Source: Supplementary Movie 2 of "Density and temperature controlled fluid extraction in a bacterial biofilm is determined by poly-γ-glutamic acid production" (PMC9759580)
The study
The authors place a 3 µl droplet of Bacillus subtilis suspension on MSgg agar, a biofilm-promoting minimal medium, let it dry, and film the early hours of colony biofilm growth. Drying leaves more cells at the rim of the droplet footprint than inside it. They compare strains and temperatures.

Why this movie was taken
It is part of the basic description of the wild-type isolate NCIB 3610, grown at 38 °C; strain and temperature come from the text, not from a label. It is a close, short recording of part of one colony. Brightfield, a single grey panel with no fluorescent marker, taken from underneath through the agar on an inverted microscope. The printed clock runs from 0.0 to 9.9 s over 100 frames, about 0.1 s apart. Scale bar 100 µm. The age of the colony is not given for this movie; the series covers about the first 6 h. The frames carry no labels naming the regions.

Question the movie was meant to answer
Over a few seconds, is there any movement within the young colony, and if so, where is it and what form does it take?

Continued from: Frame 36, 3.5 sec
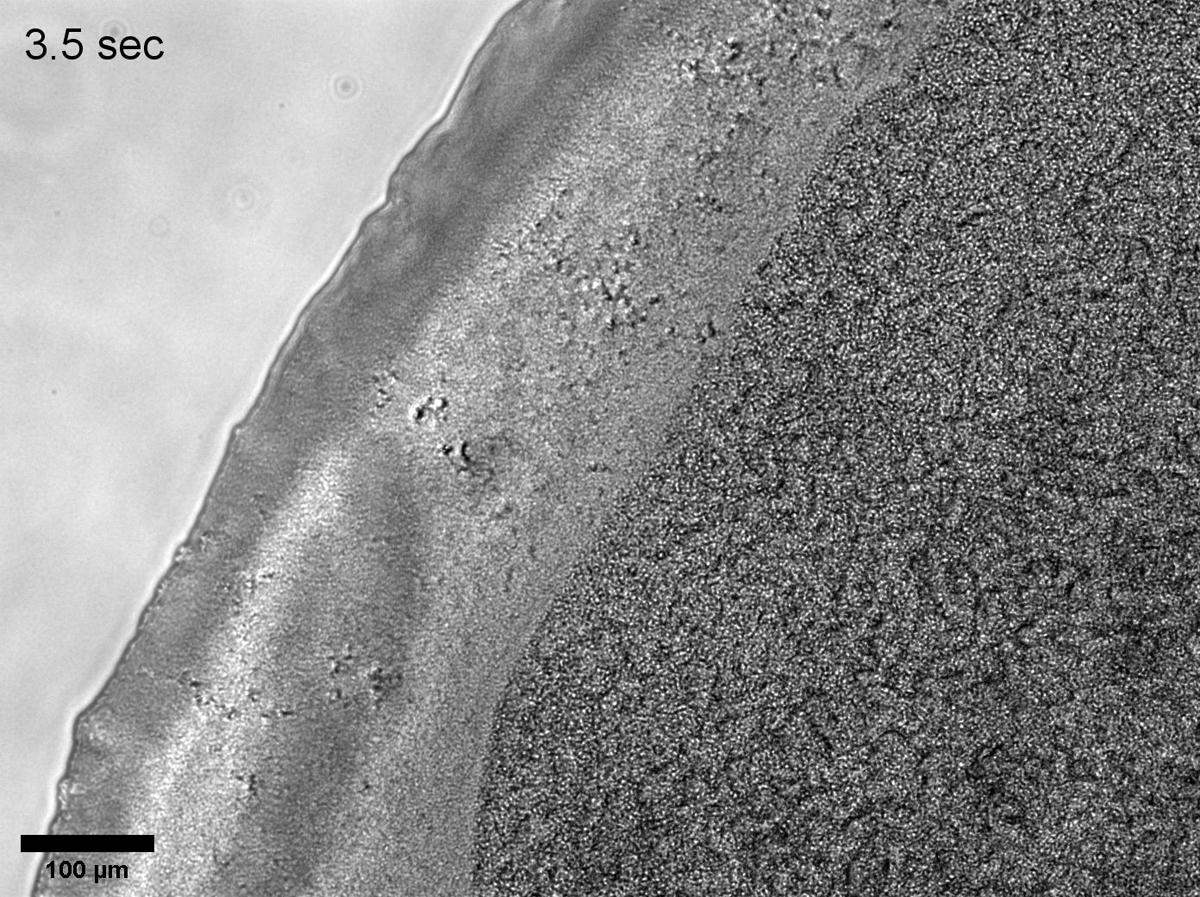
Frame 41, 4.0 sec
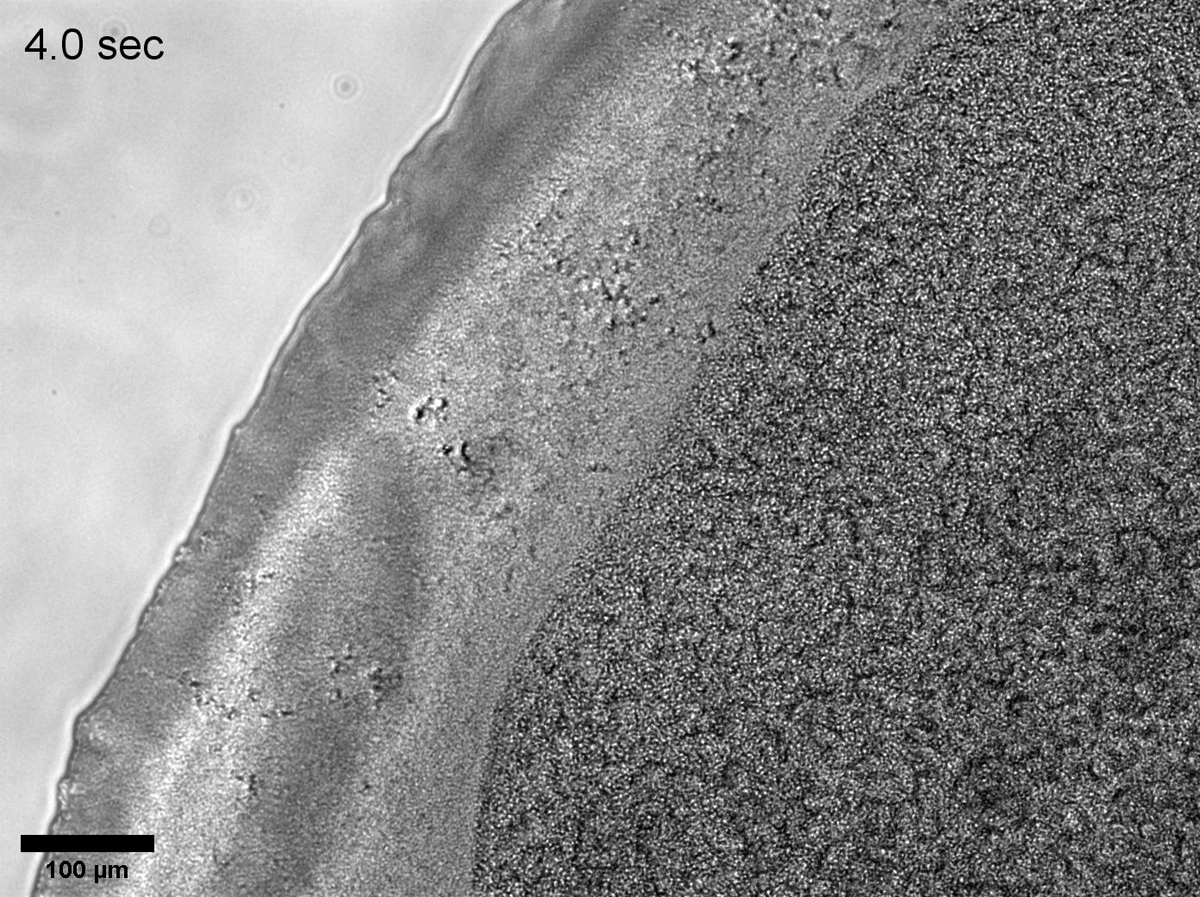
The interior cells remain fully active, and their drift even quickens slightly, by about a tenth, toward 4.0 s. Some 65–80 µm inside the boundary, two neighbouring swirls about 45 µm apart turn in opposite senses, with cells drifting at 5–6 µm/s around them. Such pairing is what fluid and crowding would favour, because oppositely turning neighbours move the same way where they meet.

Deep in the interior, one dark group keeps re-forming in about the same neighbourhood from roughly 3.6 to 3.9 s, changing outline, beside one of the darker regions. Another darker region fades over this half second, after holding its place from the start, while the other two stay. These regions are therefore temporary, lasting seconds rather than tenths of a second. That fits crowds or pile-ups of cells that gather and disperse slowly better than fixed unevenness in the layer, although the layer's thickness was not measured.

No shared heading appears across the interior. The rim's clusters and boundary stay fixed.

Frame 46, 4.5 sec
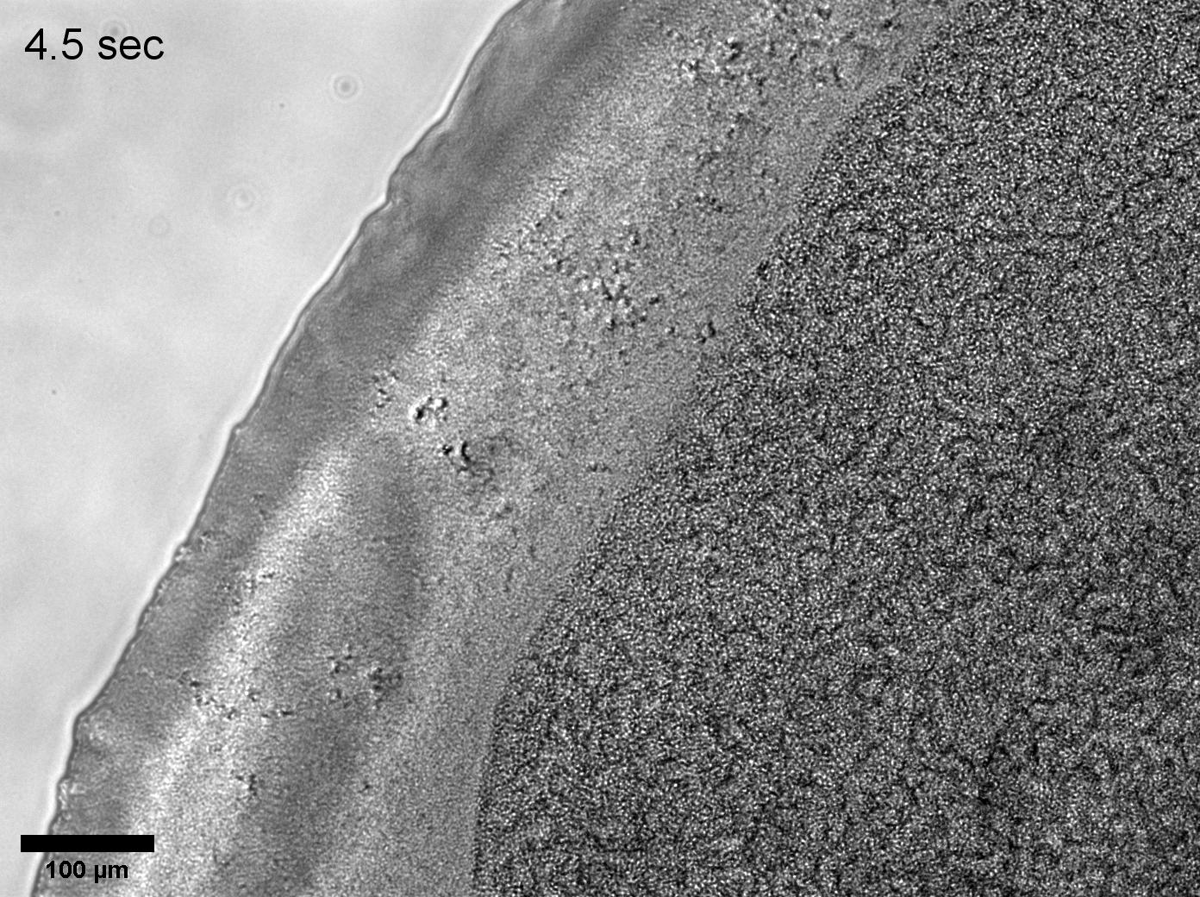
The swimmers continue in the same steady state, with small swirls and dark streaks appearing and dissolving but not spreading. Deep in the interior, a curved group some 30–40 µm long becomes distinct near 4.2 s, keeps roughly its place through 4.4 s and is fading by 4.5 s. Another dark streak, at the edge of a darker region, stays recognisable from about 4.2 to 4.5 s while the grain around it changes. About 60 µm inside the boundary, one swirl has turned the same way since about 1.9 s, so a few patterns of drift outlive many generations of streaks. The two remaining darker regions hold position, as expected for slowly changing crowds when the drift around them is only about 3 µm/s.

Such unflagging activity suggests that the interior cells still have energy to spend. In other work, *B. subtilis* flagella are driven by the proton-motive force, and dense suspensions slow when oxygen runs out. Here the layer is probably thin enough for air to resupply them, though oxygen was not measured.

The rim's clusters and the boundary remain fixed.

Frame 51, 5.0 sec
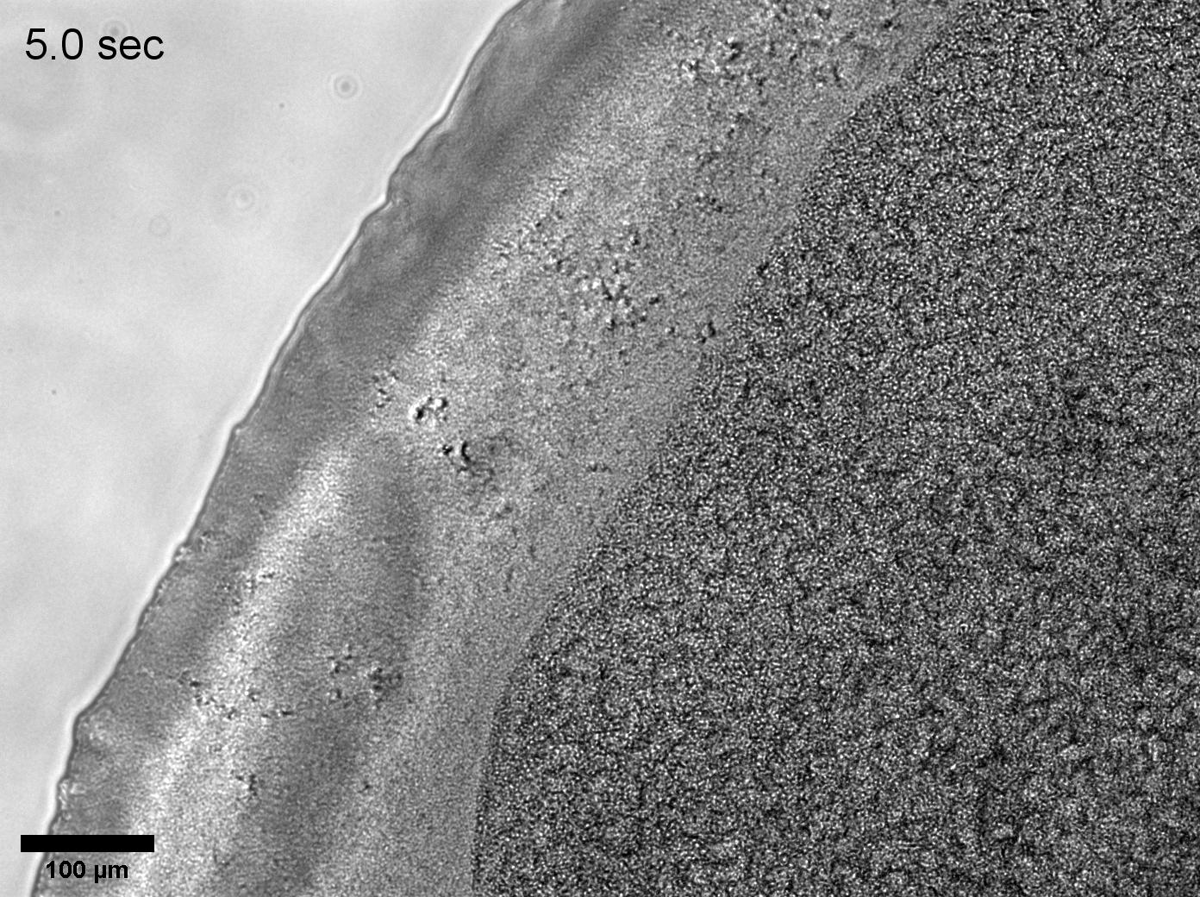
The interior cells keep circulating and regrouping without slowing. Deep in the interior, a hooked dark group a few tens of micrometres long is well formed from about 4.6 to 4.9 s, changes outline, and is weakening but still recognisable at 5.0 s. It lies within one of the darker regions. It has lasted at least half a second, longer than most streaks, so crowding there may hold cells together.

The rim's clusters and the boundary have now held still for five seconds. Beyond about 15 µm into the rim, its grain changes no more from moment to moment than the bare agar does, so no swimmers can be seen within it. The interior slows on approach: groups drift at about 4 µm/s 100–200 µm inside the boundary, but at only 1–2 µm/s in the last few tens of micrometres. Cells beside the rim therefore have little push, and would drift under 10 µm in five seconds even if they all headed for it. The rim is probably too crowded, or too poor in free liquid, for flagella to move cells through it, although cells inside it may also be non-motile or bound by early matrix.

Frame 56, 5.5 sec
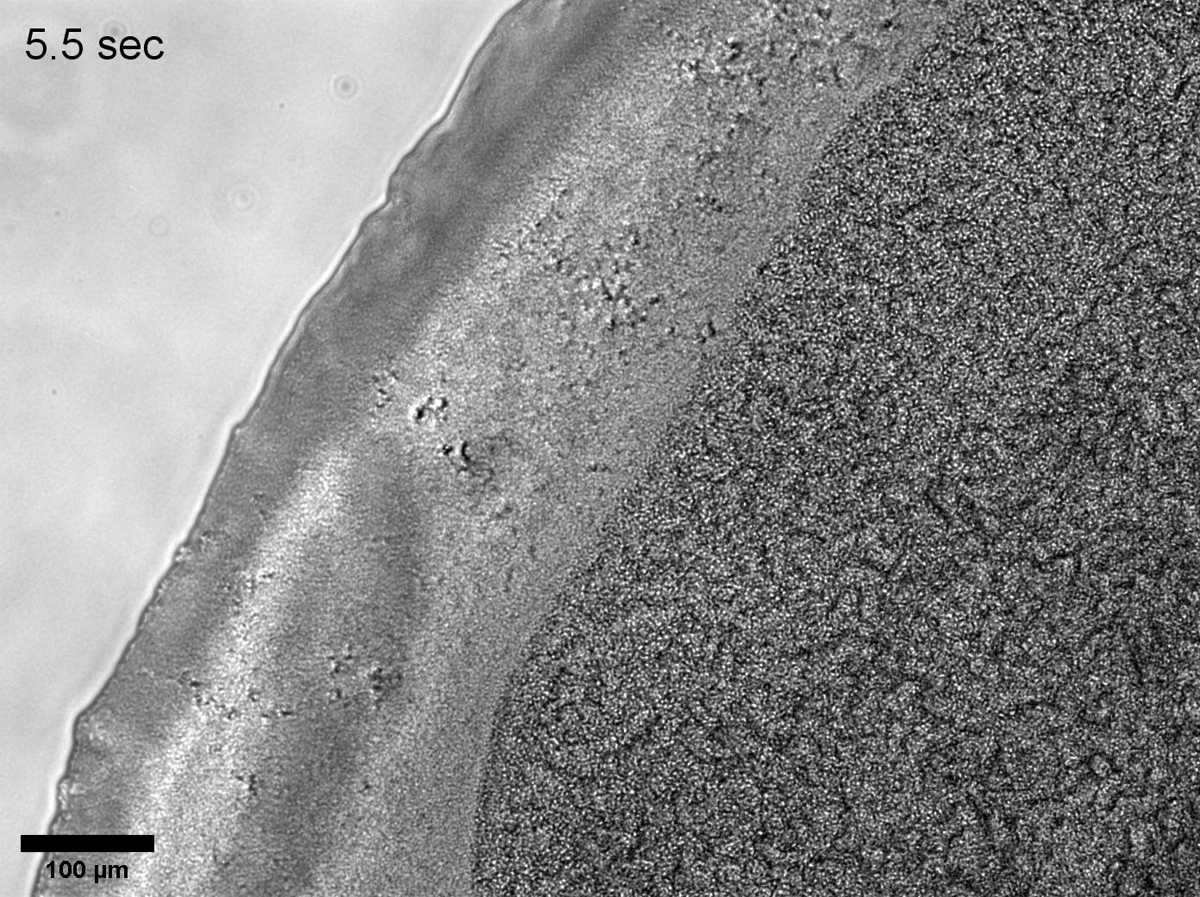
The deeper interior cells break into more numerous dark streaks, while the overall pace of their drift does not change. From about 5.3 s the share of the deeper layer occupied by streaks rises by roughly a fifth; nearer the rim it stays about where it was. Two neighbouring streaks, each roughly 30–40 µm long, stay in about the same place from 5.3 to 5.5 s while changing outline. A longer upright one becomes distinct deeper in only by 5.5 s.

The rise is probably a local rearrangement rather than a wave of order: groups move no faster, neighbourhoods are no better aligned, and swirls remain as small. The rim's clusters stay equally sharp, so a focus shift does not explain it. At the same time the broad dark patch followed since the start lightens markedly. Its crowded cells may be dispersing into the surrounding layer, which could help to make streaks elsewhere, though this is a guess because cells cannot be followed.

Headings still differ between neighbourhoods, no stream forms, and the rim and its boundary stay fixed.

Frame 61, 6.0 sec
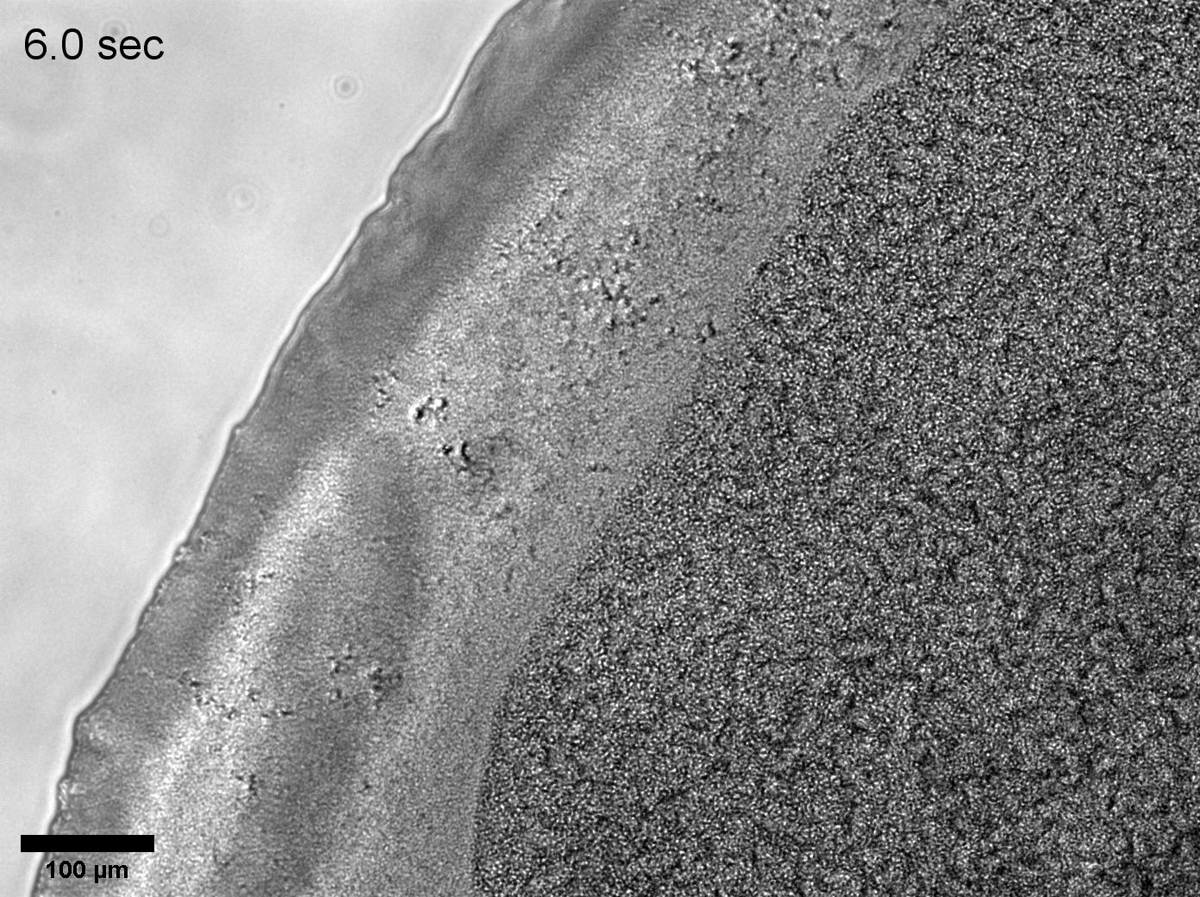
Individual groups of interior cells break up, but the raised level of dark streaking deep in the interior persists to 6.0 s, so there is no general collapse. The two neighbouring streaks bend and thin from 5.6 to 5.7 s and are lost by 5.8 s. The longer upright one gives way to a curved group beside it, which also disperses by 5.8 s. Others take their place deeper in, while streaks nearer the rim become slightly fewer.

The two zones thus change independently, which argues against a signal or a shared threshold coordinating the whole interior. It also weighs against a change in focus, as does the unchanged sharpness of the rim's clusters. The drift of the grain keeps its usual pace, and some swirls are notably durable. One about 60 µm inside the boundary has turned in the same sense since roughly 2.5 s, its cells drifting at about 5 µm/s. At that rate it has still completed well under one full turn.

The rim's clusters and the boundary stay fixed.

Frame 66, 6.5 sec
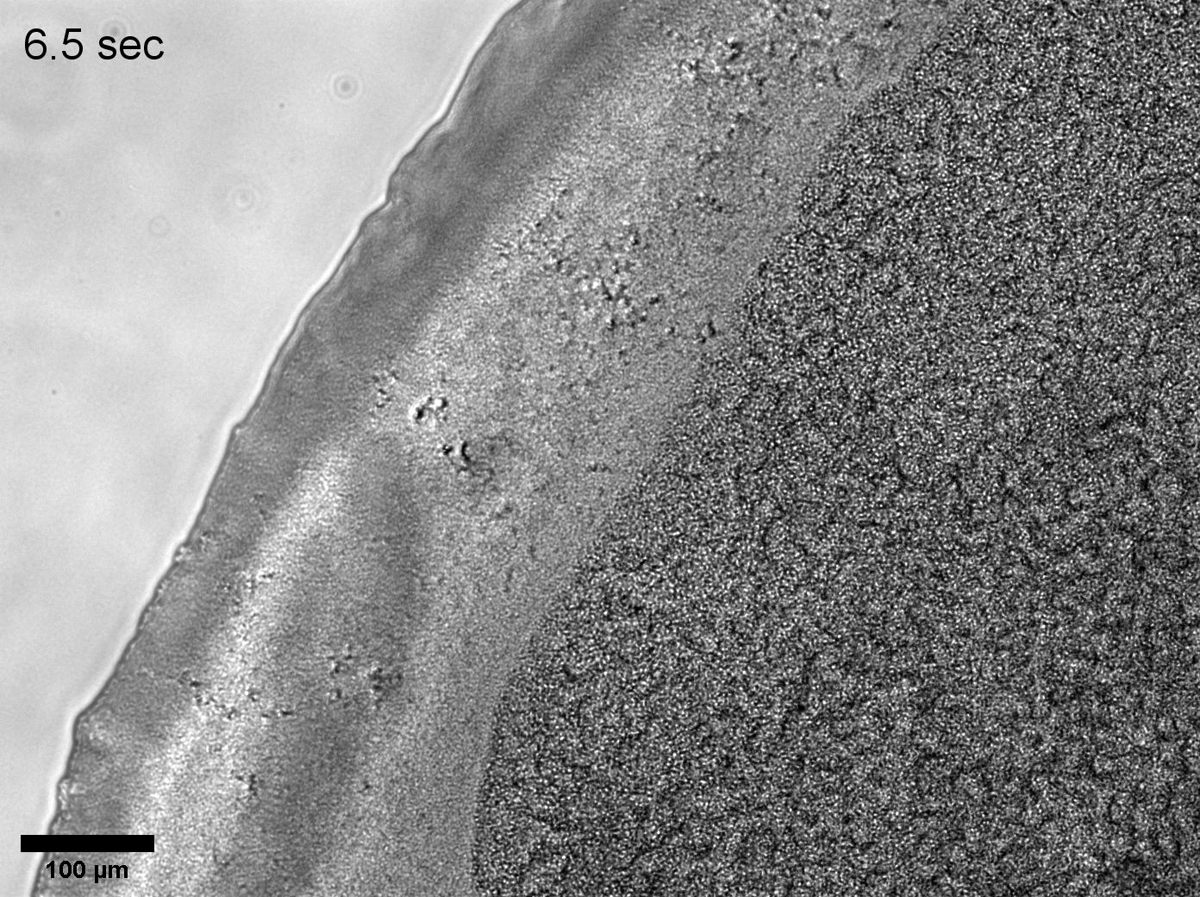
The interior cells keep circulating at the same pace, while the extra dark streaking deep in the interior eases back toward its usual level. Single groups still form there: from 6.3 to 6.5 s an upright one roughly 30 µm long keeps about the same place while its outline changes, and a small hooked one becomes distinct at 6.4 s and is still there at 6.5 s. Nearer the rim the streaks stay at about their average abundance.

These are local events rather than a return of order, since neither the drift speed nor the alignment of neighbourhoods rises with them. The second of the broad dark regions is now lightening too, having darkened after about 2.0 s. Crowds of this kind seem to gather and disperse over a few seconds, roughly ten times longer than a streak lives, as expected if cells drifting at about 3 µm/s need seconds to leave an area tens of micrometres wide.

No shared heading appears, and the rim and boundary remain still.

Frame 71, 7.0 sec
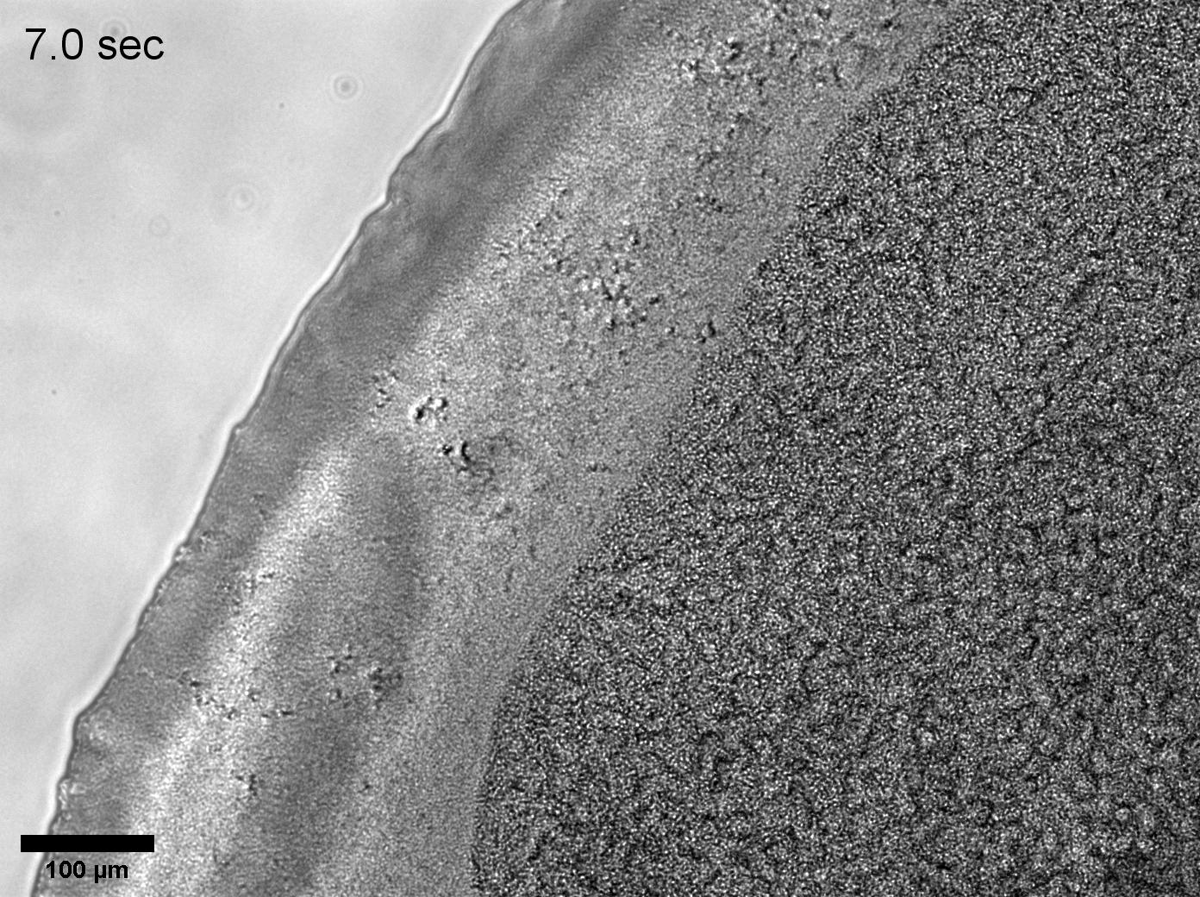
The interior cells keep rearranging locally while the last of the broad dark regions seen earlier disperse. From 6.6 to 6.8 s, short, curved dark streaks keep forming and changing shape deep in the interior. One branched group some 40–50 µm across is distinct at 6.8 s, keeps roughly its place at 6.9 s and has largely dissolved by 7.0 s.

The deep regions that stood out until about 6 s now look little darker than their surroundings. They therefore owed much of their darkness to the cells themselves, gathered or piled up for a few seconds, rather than to a fixed unevenness in the layer, as I had favoured. In other work, dense *B. subtilis* swarms form dark, shifting jams and islands in this way (PMC7963483). Here they have come and gone without a visible lasting aggregate.

The drift is unchanged, typically 3–4 µm/s in small swirls that turn both ways. The rim's clusters and the boundary remain fixed.

